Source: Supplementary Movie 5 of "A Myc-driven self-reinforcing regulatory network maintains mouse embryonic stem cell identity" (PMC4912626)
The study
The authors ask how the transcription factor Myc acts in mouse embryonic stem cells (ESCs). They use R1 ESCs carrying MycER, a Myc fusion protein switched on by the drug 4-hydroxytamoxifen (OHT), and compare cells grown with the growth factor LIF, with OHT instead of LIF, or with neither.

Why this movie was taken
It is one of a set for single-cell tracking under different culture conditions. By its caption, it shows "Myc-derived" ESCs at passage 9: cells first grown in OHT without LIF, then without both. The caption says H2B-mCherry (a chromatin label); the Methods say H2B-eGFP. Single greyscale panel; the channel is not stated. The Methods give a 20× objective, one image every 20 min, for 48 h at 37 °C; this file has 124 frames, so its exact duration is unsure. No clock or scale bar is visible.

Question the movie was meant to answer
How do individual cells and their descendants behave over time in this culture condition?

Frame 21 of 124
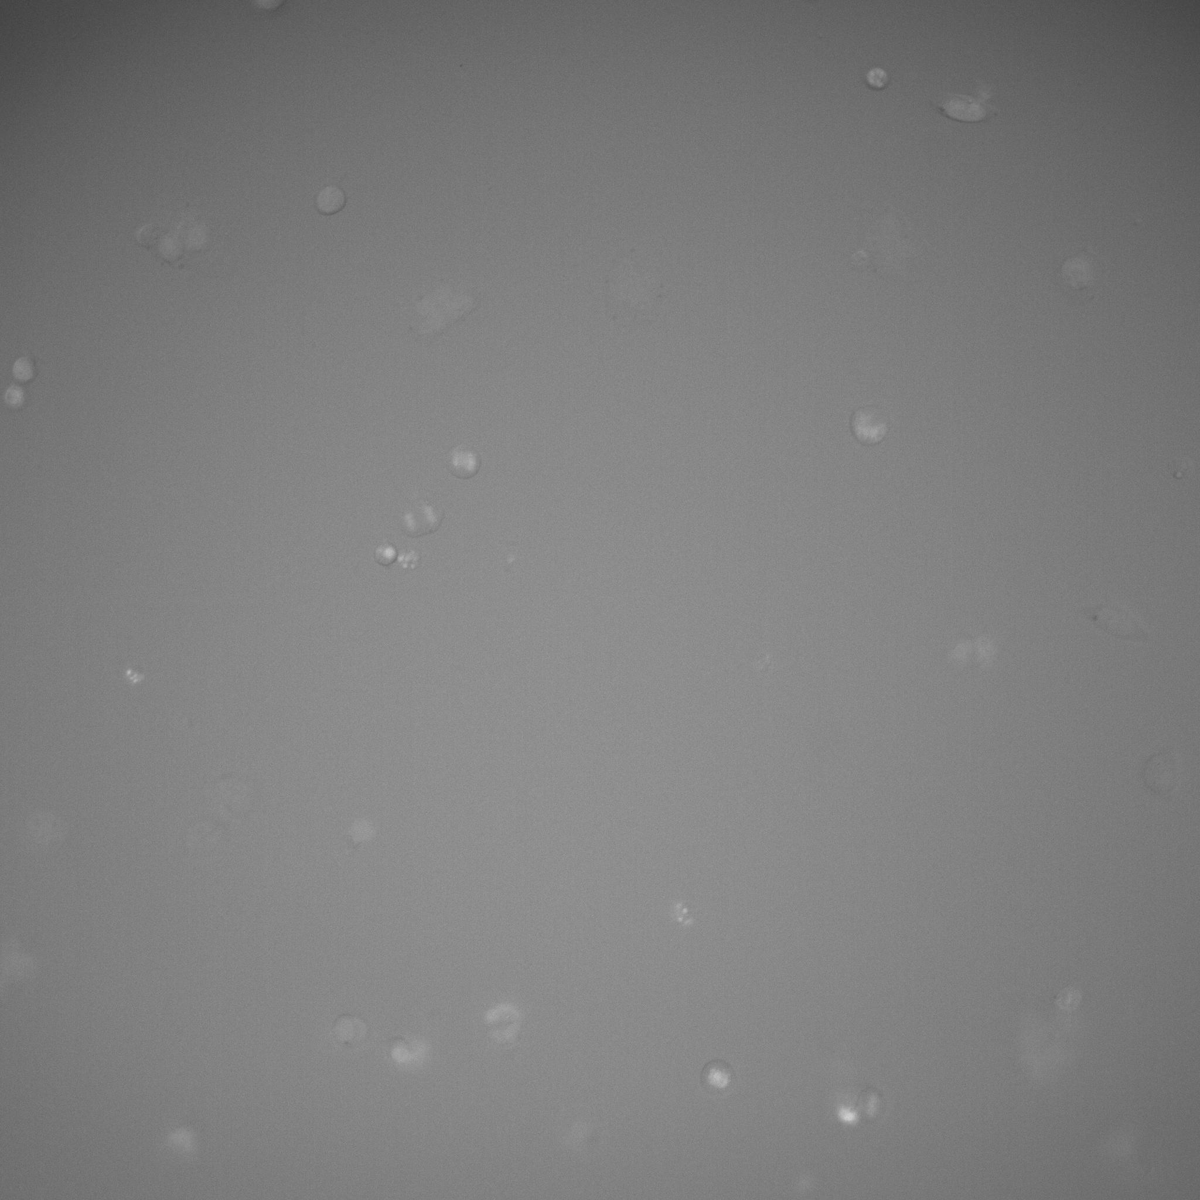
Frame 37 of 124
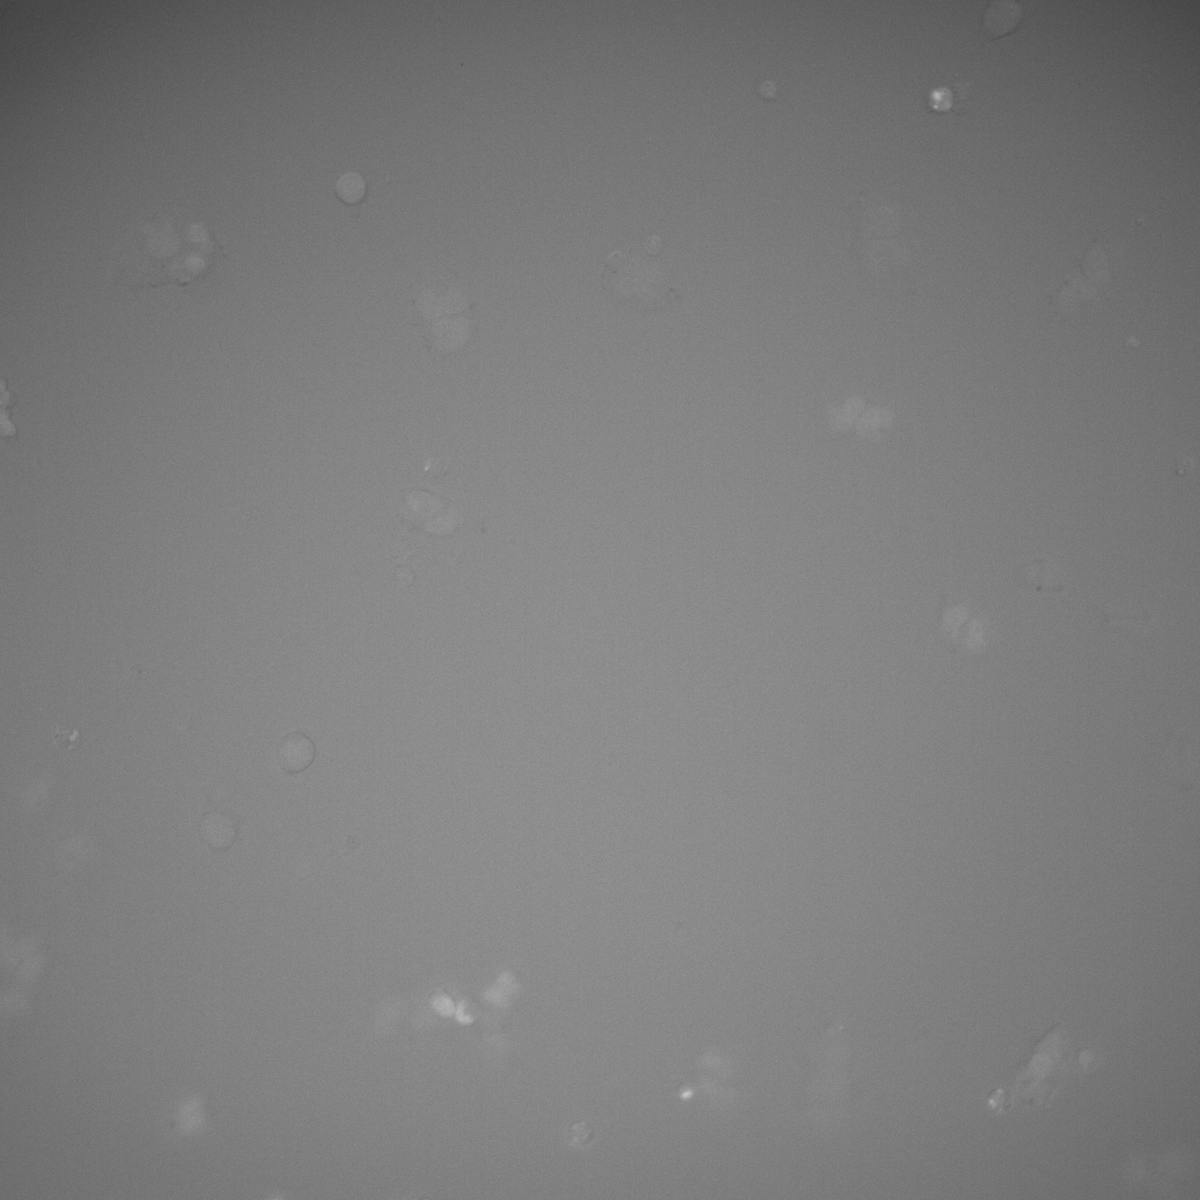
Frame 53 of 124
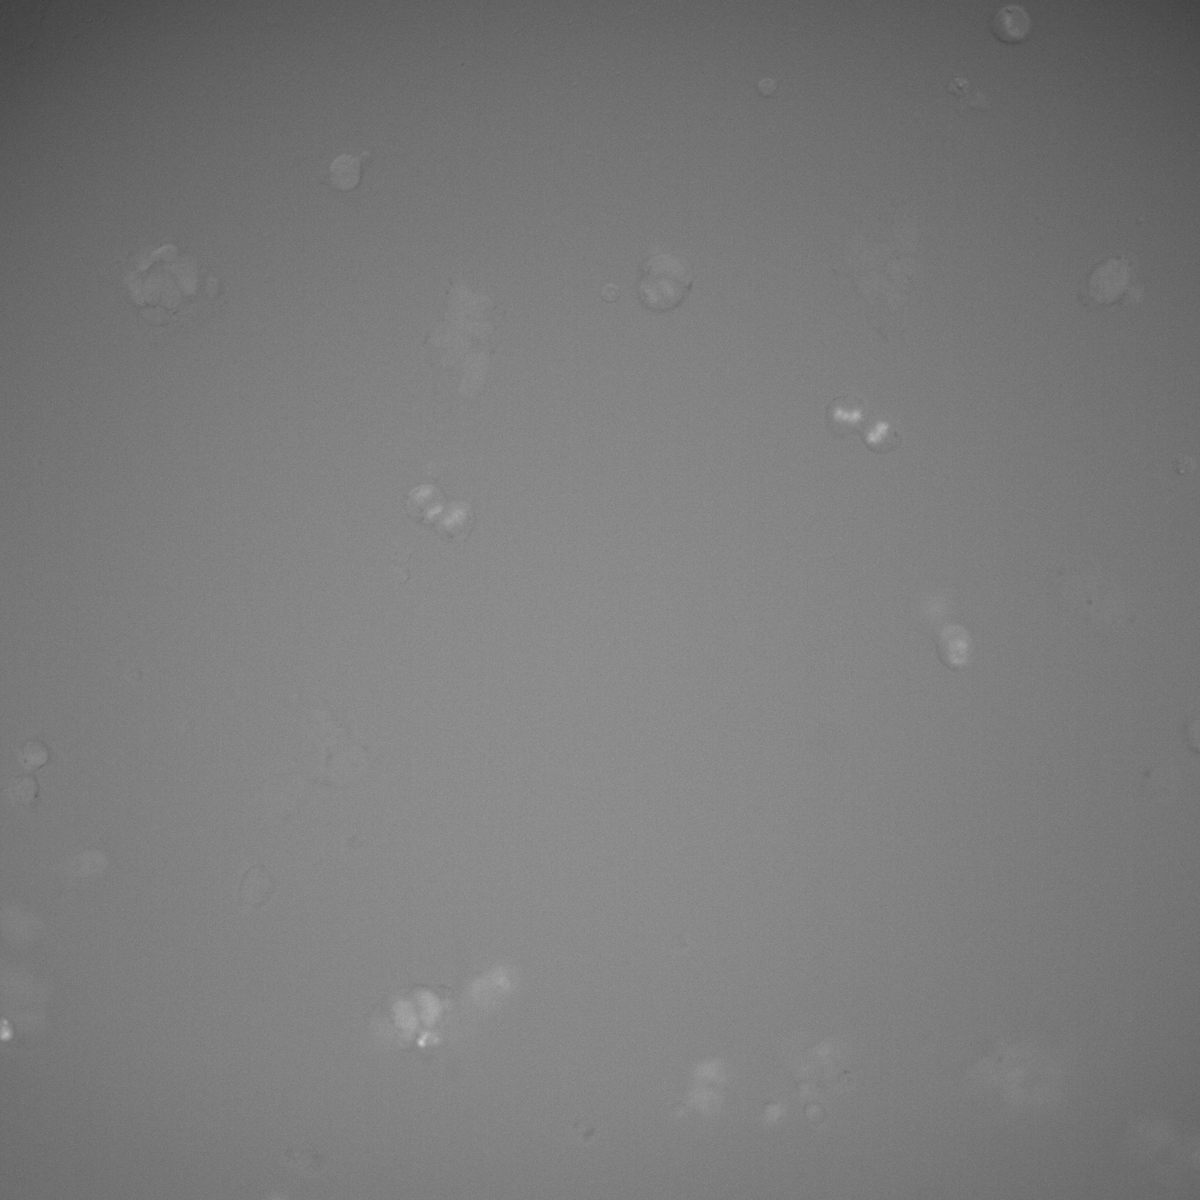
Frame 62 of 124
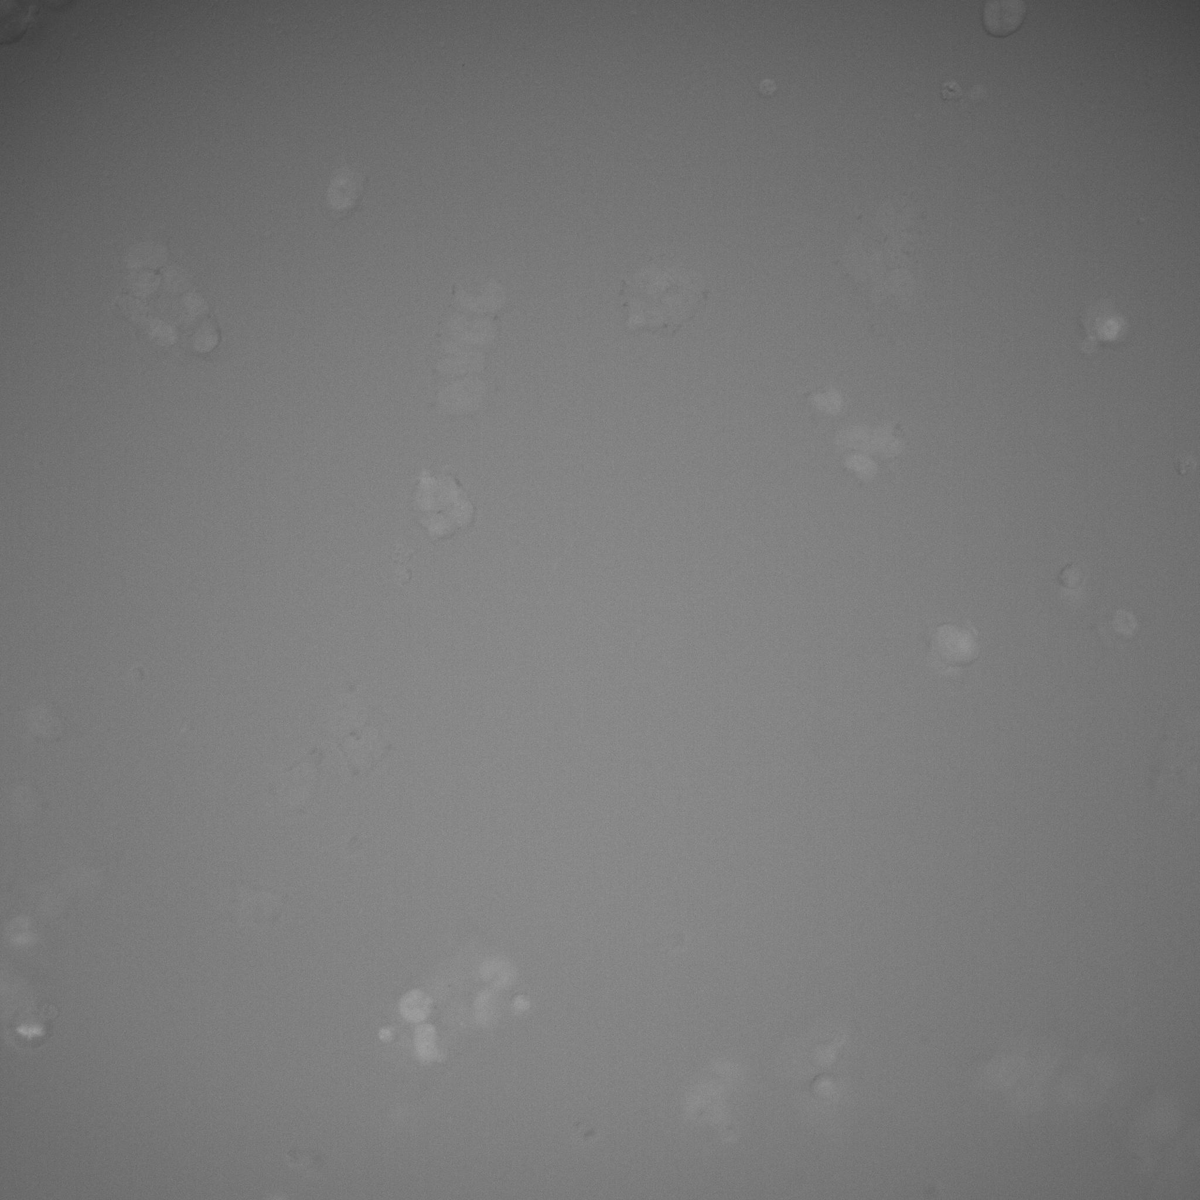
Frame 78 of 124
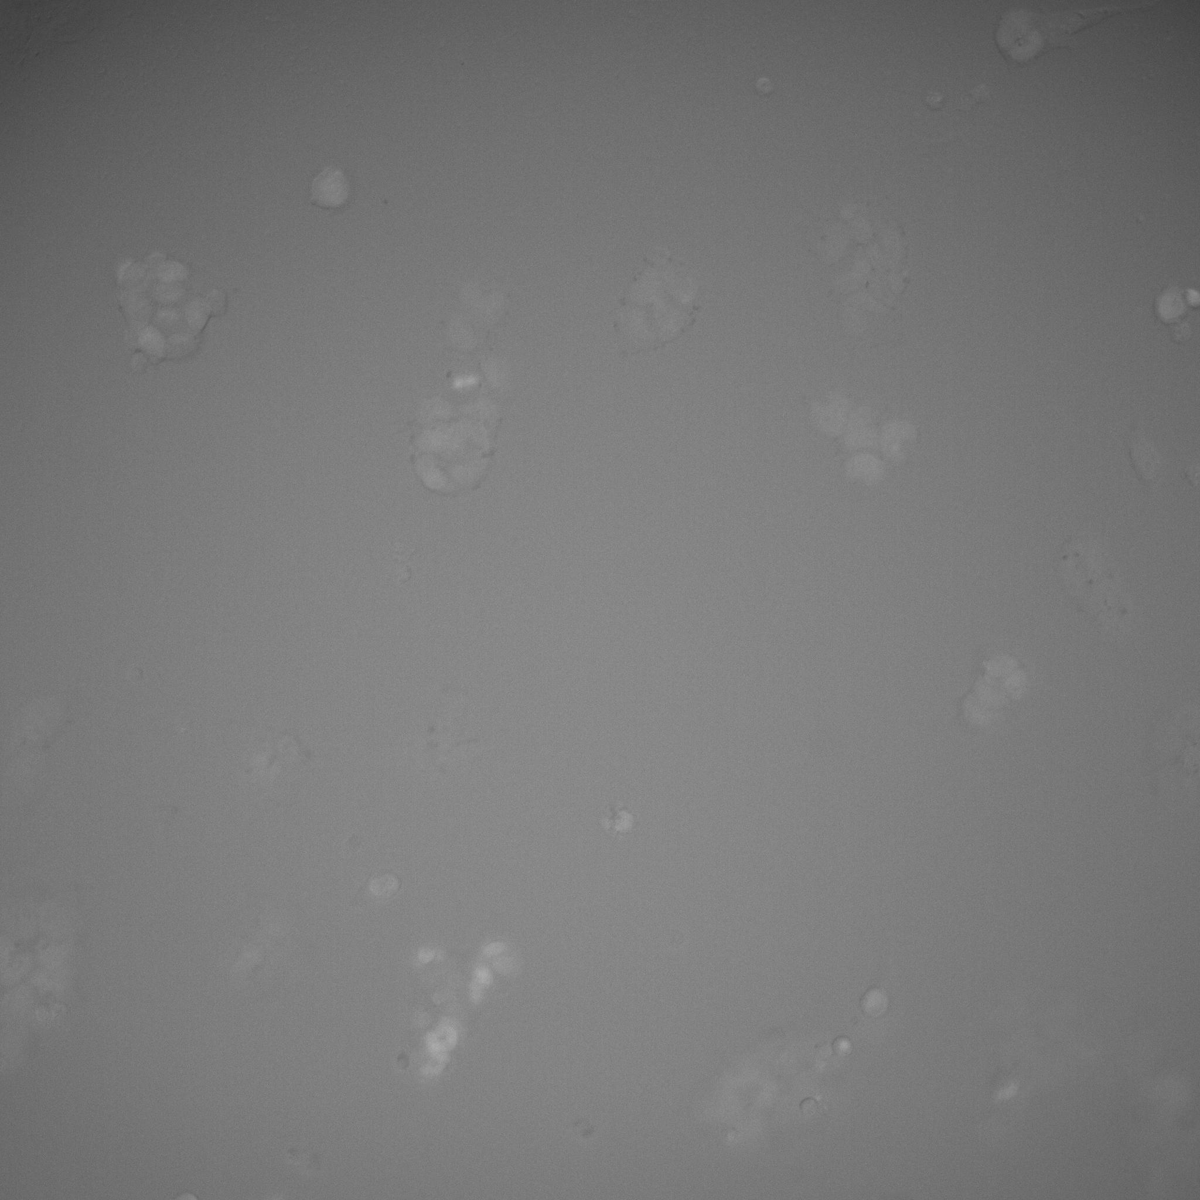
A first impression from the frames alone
A lone cell may have failed cytokinesis and died about one cycle later. Seen: this cell sits alone for tens of frames, brightens at 43, shows as two touching bodies at 46, and is one round body again from 50 to about 78. It blebs at 79 and is fragments by 82-85. No second daughter stays nearby. Inference: the furrow may have regressed to leave a binucleate or tetraploid cell, or the sisters may have re-adhered on top of each other. Birth near 11, the attempted split near 44-46 and death near 79-82 are each about 33-36 frames apart, close to one cycle in the dividing families, so death could fall at its next mitosis. The notes recorded only its final blebbing.

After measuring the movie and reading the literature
One dying ball was probably two sister cells
In one case, what looked like a stem cell that failed to divide is more likely two sister cells that separated, pressed back into one round ball, and died about one cell cycle later.

The first reader saw a solitary Myc-derived ES cell divide, become one body again and die about one cycle later, and suggested failed cytokinesis. The events are real, but the reading is not supported. It cannot be settled directly: there is no membrane marker, and the object died before a second mitosis could show one cell or two. It is one event.

The cell was born at 9-11, formed a plate at 43-44 and gave two near-equal bodies at 45-46. At 46 the signal between them falls to background, as between its mother's daughters at 11, which moved apart. The bodies then pressed together, with a seam by eye at several frames up to 72. Area rose from 632 px before mitosis to 856 px at 47-58 and about 1,080 px at 78; signal did not halve, and no cell left. Both daughters stayed; these totals cannot say whether they remained separate.

One measurement goes against two cells. The seam index rises from 0.12 to 0.30 and 0.54, but falls to 0.11 at 68-78, below anything sustained in the first LIF control (0.30). The index is, however, unreliable. In s3 (785,209) it stays at 0.0-0.2 for about eight frames, the seam then returns, and two asynchronous mitoses follow. Overall, five of five chosen isolated doublets in s2 and s3 separated, compacted to one outline, and later showed several bodies or a clear boundary; in three of five, plates show two cells. They were chosen by eye, and none is Myc-derived. In the Myc-derived movie one seamed pair divided as two cells. So a single round outline in these cells is weak evidence for failed division.

Death comes in steps: small bodies at 79, a main body with 66% of the signal at 80, fragments by 82. Two sisters dying in turn would fit, but so would blebbing of one cell. None of the five controls died before dividing, so they say nothing about the death. It came 34 frames after the split, near the mother's cycle, but without a visible plate; its cause is untested.

The paper reports more death in Myc-derived cells and draws two single-sister deaths, with euploid late-passage karyotypes. Shared sister fate and slow abscission are published. What remains is an ordinary example and a caution for tracking.

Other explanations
1. Late furrow regression or sister fusion, giving a binucleate/tetraploid cell (about 14%). For: seam index at single-cell level at 68-78; two lobes appear to share one spread outline at 59-65. Against: full gap at 46, seam to 67 and again by eye at 72, and control s3 (785,209). Area and signal fit both readings.
2. One daughter left or died early (<2%): no drop in area or signal, no leaving cell.
3. Death at the next mitosis (about 10%; compatible with either reading). For: death 34 frames after 45, against 34-35 for the mother's cycle; n=1. Against: no plate at 74-79; a plate shorter than one frame interval could be missed.
4. Focus or display artefact (about 2%): some fragments blur at 80-81, but the key frames are sharp.

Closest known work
PMC5833898 (opened, passages): nearest for the death. Mouse ESC time-lapse sorts sister pairs into both live, both die or mixed; only 4.5% mixed in maintenance medium. Same: sisters share fate. Differs: E-cadherin-coated dishes, not Myc cells.
PMC7594744 (opened, passages): nearest for sisters staying together. Naive mouse ES sisters stay joined by bridges long after division because abscission is slow. Differs: no death or seam-loss claim in the passages read.
PMC4110749 (opened, passages): human ESC daughters both die in 62% of first and 40% of second divisions after plating. Differs: species and setting.
PMC8349555 (3D division in mouse ESC colonies) and the binucleation papers in other cell types: search results only, not opened.
Left as new: nothing beyond one example, and a caution that compact sister pairs can look like one cell in such movies.

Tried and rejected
Area and total signal as a test of failed cytokinesis: two sisters and one tetraploid cell predict the same totals. Seam index as a test of fusion: unreliable, since it reads about 0 in s2 (704,143) while two lobes are plain by eye, and in s3 (785,209) before two mitoses. My earlier statement that the first LIF doublet was 'nearly seamless' like the focal cell was too strong: its lowest 11-frame median is 0.30 against 0.11. The s1 body already held several cells, so it is dropped as a doublet control. An automatic search listed 78 candidate separations in five movies, with duplicates and false hits; 36 were shown in coarse strips and 12 (the focal event and 11 others) in finer ones, so no rate is given. One candidate search printed nothing and its saved list was reused. No plate found before death.

